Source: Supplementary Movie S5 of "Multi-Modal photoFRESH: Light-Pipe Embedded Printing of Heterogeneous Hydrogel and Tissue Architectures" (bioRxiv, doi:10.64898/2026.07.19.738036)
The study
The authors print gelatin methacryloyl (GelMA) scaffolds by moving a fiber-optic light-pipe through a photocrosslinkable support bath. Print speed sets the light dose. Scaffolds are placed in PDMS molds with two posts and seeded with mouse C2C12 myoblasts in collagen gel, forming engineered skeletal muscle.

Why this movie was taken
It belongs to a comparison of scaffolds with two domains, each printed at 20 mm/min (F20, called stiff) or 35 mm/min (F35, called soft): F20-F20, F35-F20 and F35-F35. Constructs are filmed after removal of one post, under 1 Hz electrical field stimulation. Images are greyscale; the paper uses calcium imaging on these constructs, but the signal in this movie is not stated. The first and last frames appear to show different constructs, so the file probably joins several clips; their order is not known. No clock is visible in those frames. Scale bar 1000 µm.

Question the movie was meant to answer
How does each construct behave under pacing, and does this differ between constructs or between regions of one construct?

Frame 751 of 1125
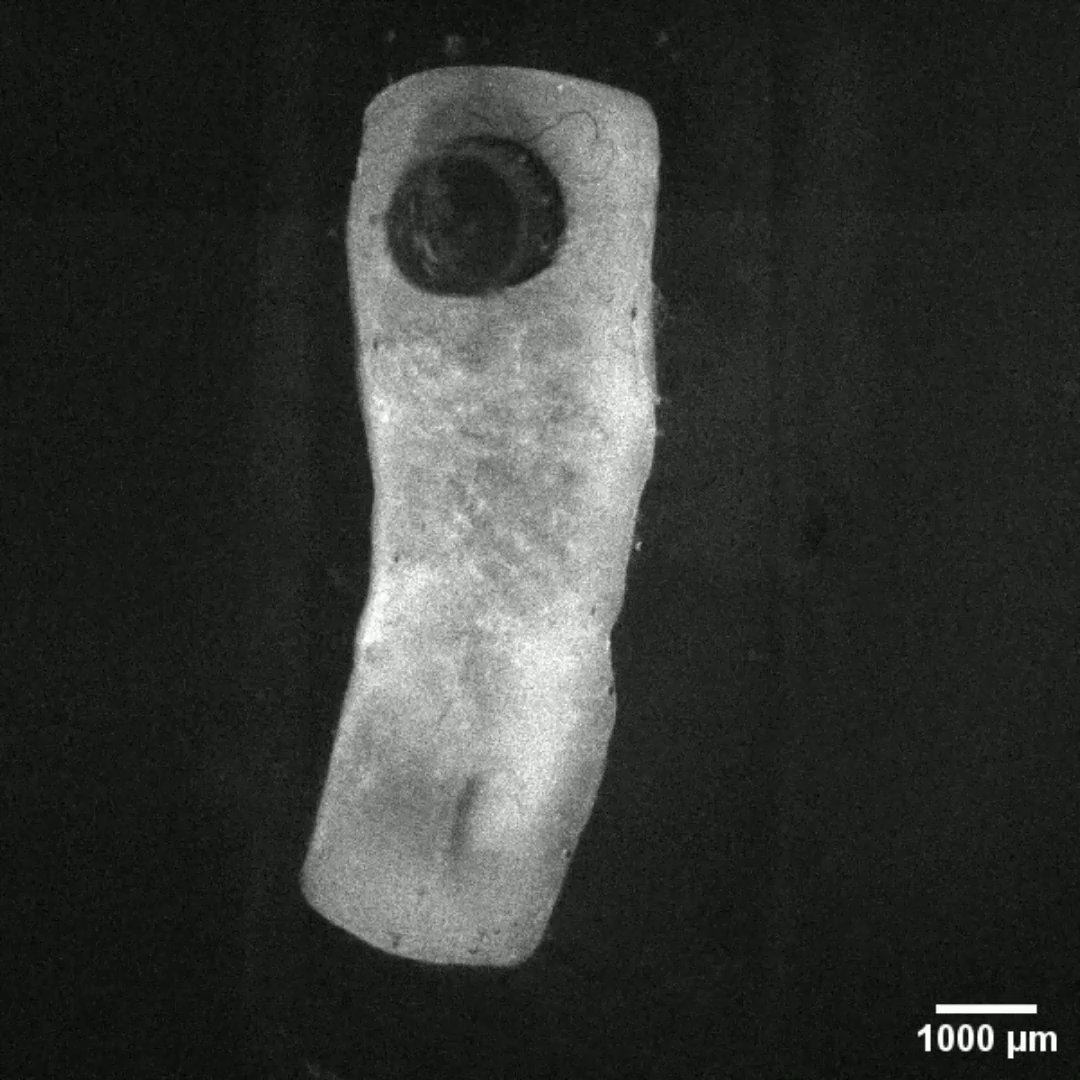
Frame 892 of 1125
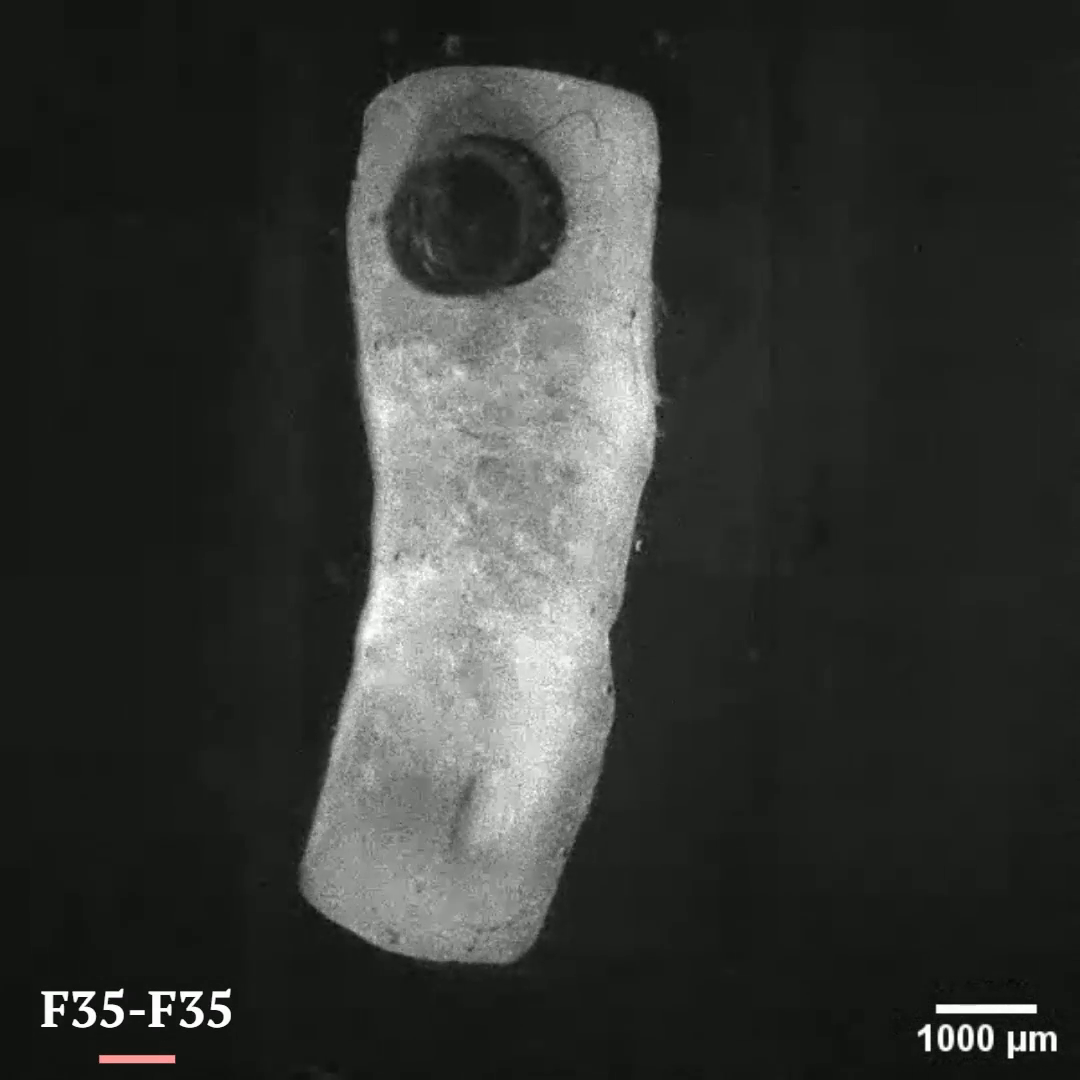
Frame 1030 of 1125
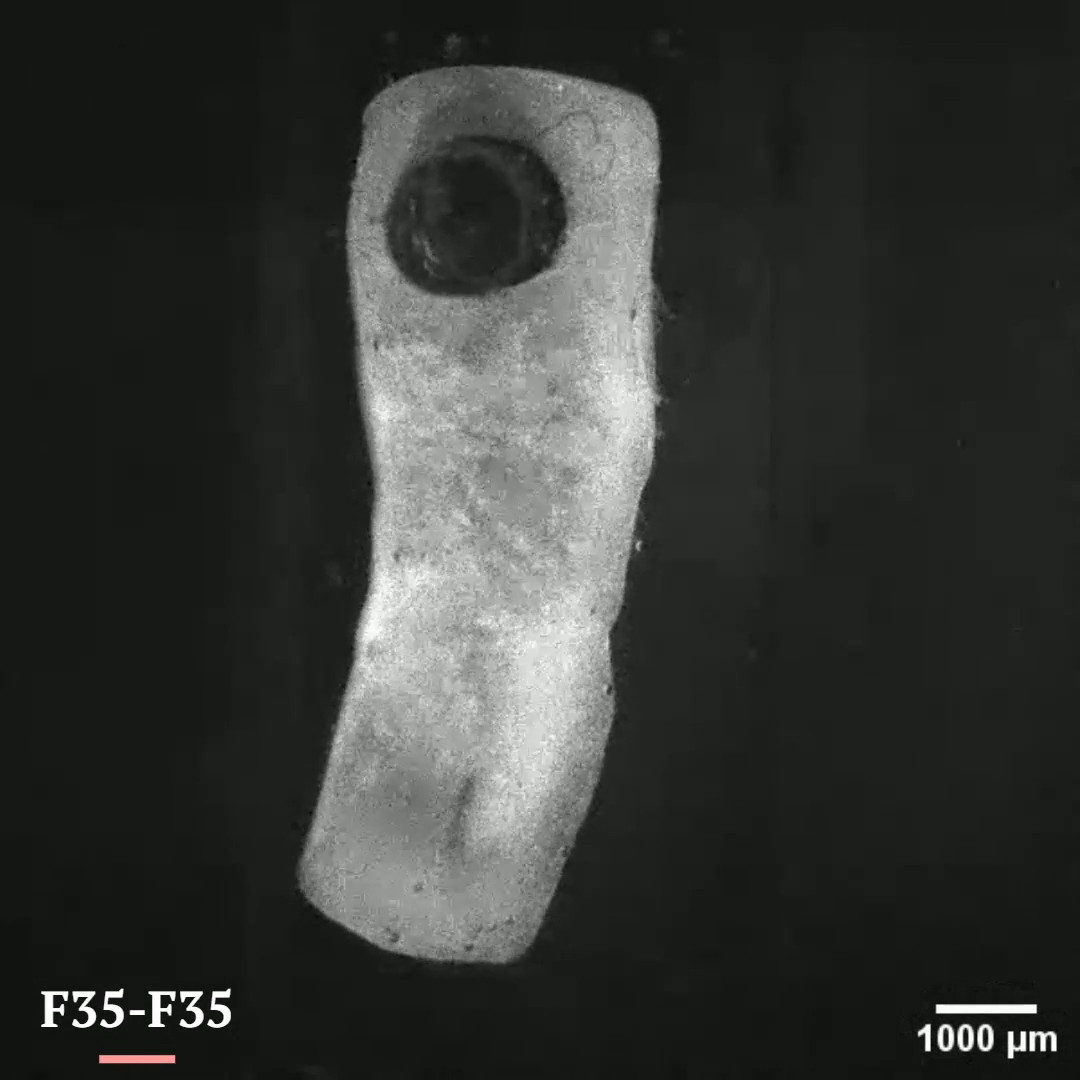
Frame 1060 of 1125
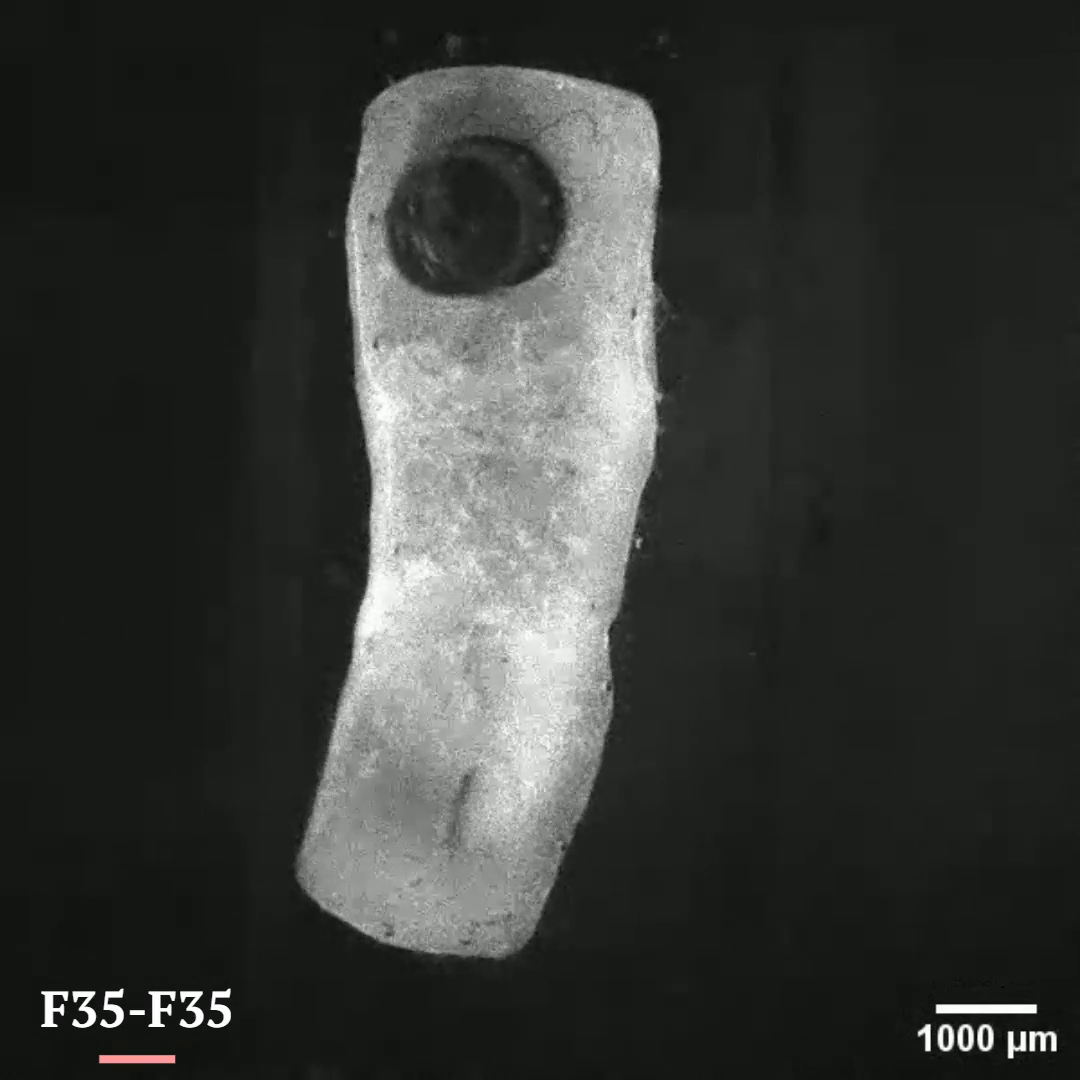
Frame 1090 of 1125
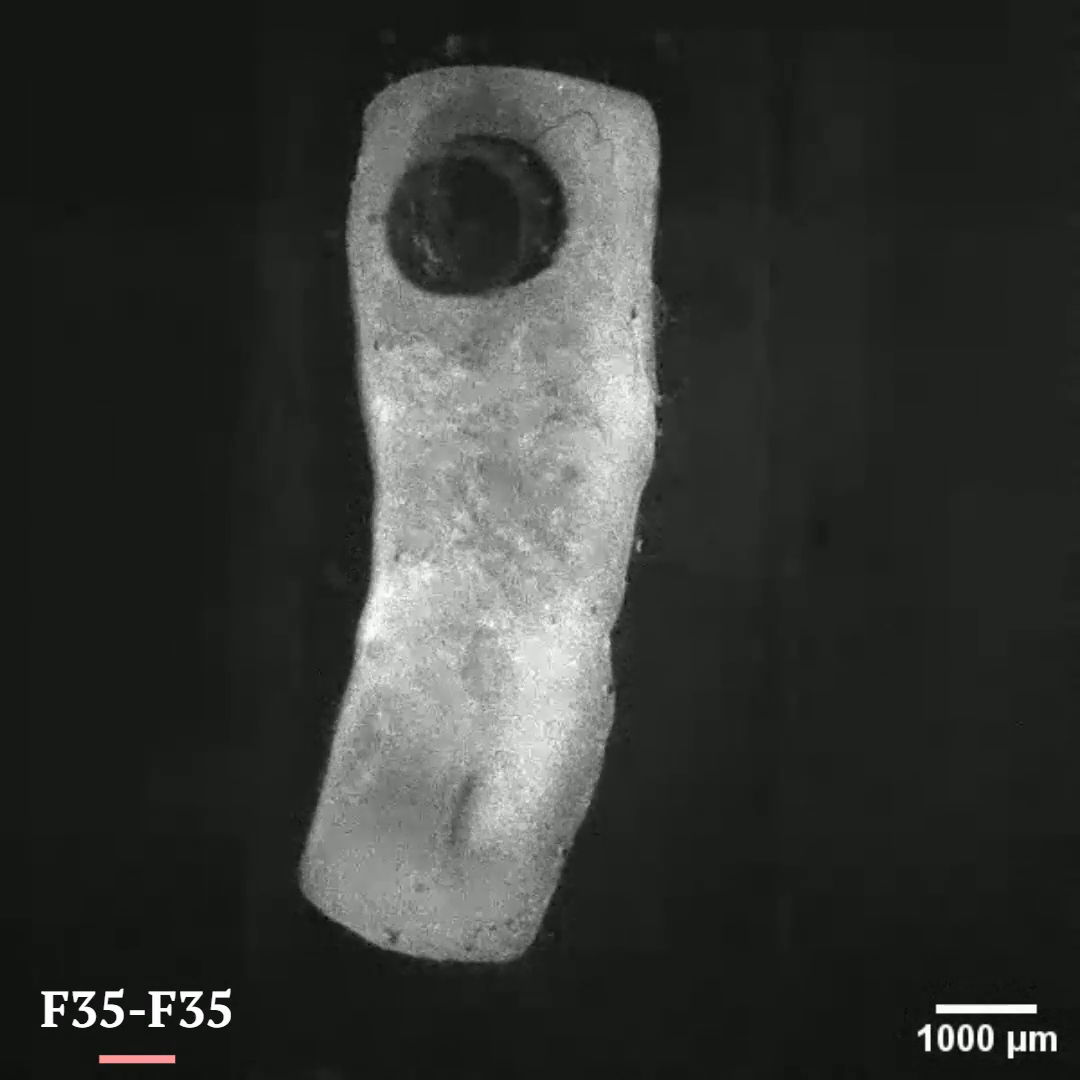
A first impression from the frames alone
The brightest resting tissue in the soft strip is nearly silent, and a nominally uniform scaffold works as an active half and a passive half. Measured: tissue next to the post shortens about 2.2% per beat with several per cent signal rise, while the free half shortens only about 0.3% and its signal hardly changes. Yet the steadily brightest flank lies in that quiet half. If a calcium dye is used, resting brightness does not predict response there. Inference: candidates are unfused or thick cell mass, damaged cells with high resting calcium or saturated dye, injury at post removal, lost tension, or a weaker local field. In F20-F35 the margins stay active well toward the free end, which makes free-end position alone a weaker explanation.

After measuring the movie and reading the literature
Released end of soft muscle strip responds less
In one soft engineered-muscle strip, the half freed from its post gives about half the fluorescence rise and much less shortening than the anchored half on every beat measured, but its brightest patch is not silent and probably looks bright because of how the strip changed shape on release.

What is missing comes first. There is one F35-F35 strip, no paced movie of it before release, and no stain for living cells, so the cause of what follows is untested. Two other released strips in the same movie do not show it.

The clip shows a soft strip held at its top post and freed at the bottom. It twitches every 30 frames. After motion correction, the freed half brightens by 3.5% per beat and the anchored half by 7.1%; the freed half is weaker in 10 of 10 beats. The ratio survives two display gammas, five dividing lines and inclusion of the margins. Mean resting brightness is the same in both halves, and the absolute rise falls too, so an added static glow is not enough.

Shortening is also unequal, in 10 of 10 beats: 0.9% against 0.2% at the signal peak, or 1.4% against 0 to 0.5% by the other measures. The reported 2.2% was not reproduced. The freed half is weak, not inert, and motion around the slit cannot be tracked reliably.

The claim about brightness does not hold as written. The bright flank rises 3.3-3.7%. The quietest tissue is the dark patch across the slit, at 1.9%, in 10 of 10 beats. The flank is still below an equally bright patch in the anchored half (5.1%), also in 10 of 10. Within the freed half, bright and dim pixels respond alike. Position matters; brightness does not.

Fig. 4B shows this strip before release with no bright flank and an open post hole, and after release with a slit and the flank. I infer that recoil closed or folded the end and thickened the light path.

For the weaker response, uneven muscle formation is the leading account. In tethered S3 and S4 both post ends are weaker than mid-strip in 6 of 6 beats, and another F35 construct has one end visibly poorer in myosin stain. Against it, the retained post end here responds well and the released F20-F35 end is not weak. Optical effects, slack and injury remain possible.

The paper gives F35-F35 one calcium value, about 1.08, and does not divide the strip. The unevenness is therefore unreported, but heterogeneous muscle formation in GelMA is known (PMC5383707). It is a caution about whole-strip values, of low interest.

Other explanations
For the weaker signal in the lower half (exclusive; the lead has 45%):
Optical: fold, tilt, defocus or scatter in thick tissue, 22%. For: slit, unstable tracking. Against: dim, unfolded tip also gives only 0.042.
Slack or injury from post removal, 18%. For: this is the most recoiled strip. Against: 2 of 2 other released strips show no loss.
Local field difference, 8%. Parallel platinum electrodes, placement not given.
Dead, high-calcium or dye-saturated cells, 5%. For: flank below an equally bright upper patch in 10 of 10 beats. Against: dim pixels are equally weak, and no bright flank before release.
Display or codec, 2%. Against: gamma test keeps the ratio, few clipped pixels in the regions used.

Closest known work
Nearest: the source preprint (opened), same strip; reports differences between scaffolds, not within F35-F35.
PMC5383707 (opened, passages): C2C12 in GelMA; stiffer gels give fewer, clustered myotubes, and smaller cross sections more homogeneous ones. Same: uneven muscle formation in such gels. Differs: encapsulated cells, no calcium map or release in the passages read.
PMC13168760 (opened; only the abstract matched): tension loss undermines pillar readings of contractility. Differs: no regional calcium seen.
PMC4280886, PMC7264405 (not opened, abstracts): motion confounds fluorescence in contracting tissue.
Left as new: only that this one strip is uneven end to end by a factor of two. Searches reached titles and abstracts of open papers only.

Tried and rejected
Uncorrected difference maps: large false signals at edges and tip. Clipping and gamma as cause. Brightness as predictor. A truly stretching slit zone: set aside, tracking unstable. Uncorrected S3/S4 maps, replaced by per-beat corrected ones; this changed S3 correlation from -0.34 to about -0.1 and S4 from 0.01 to about 0.2. Checks failed on code errors and were rerun.

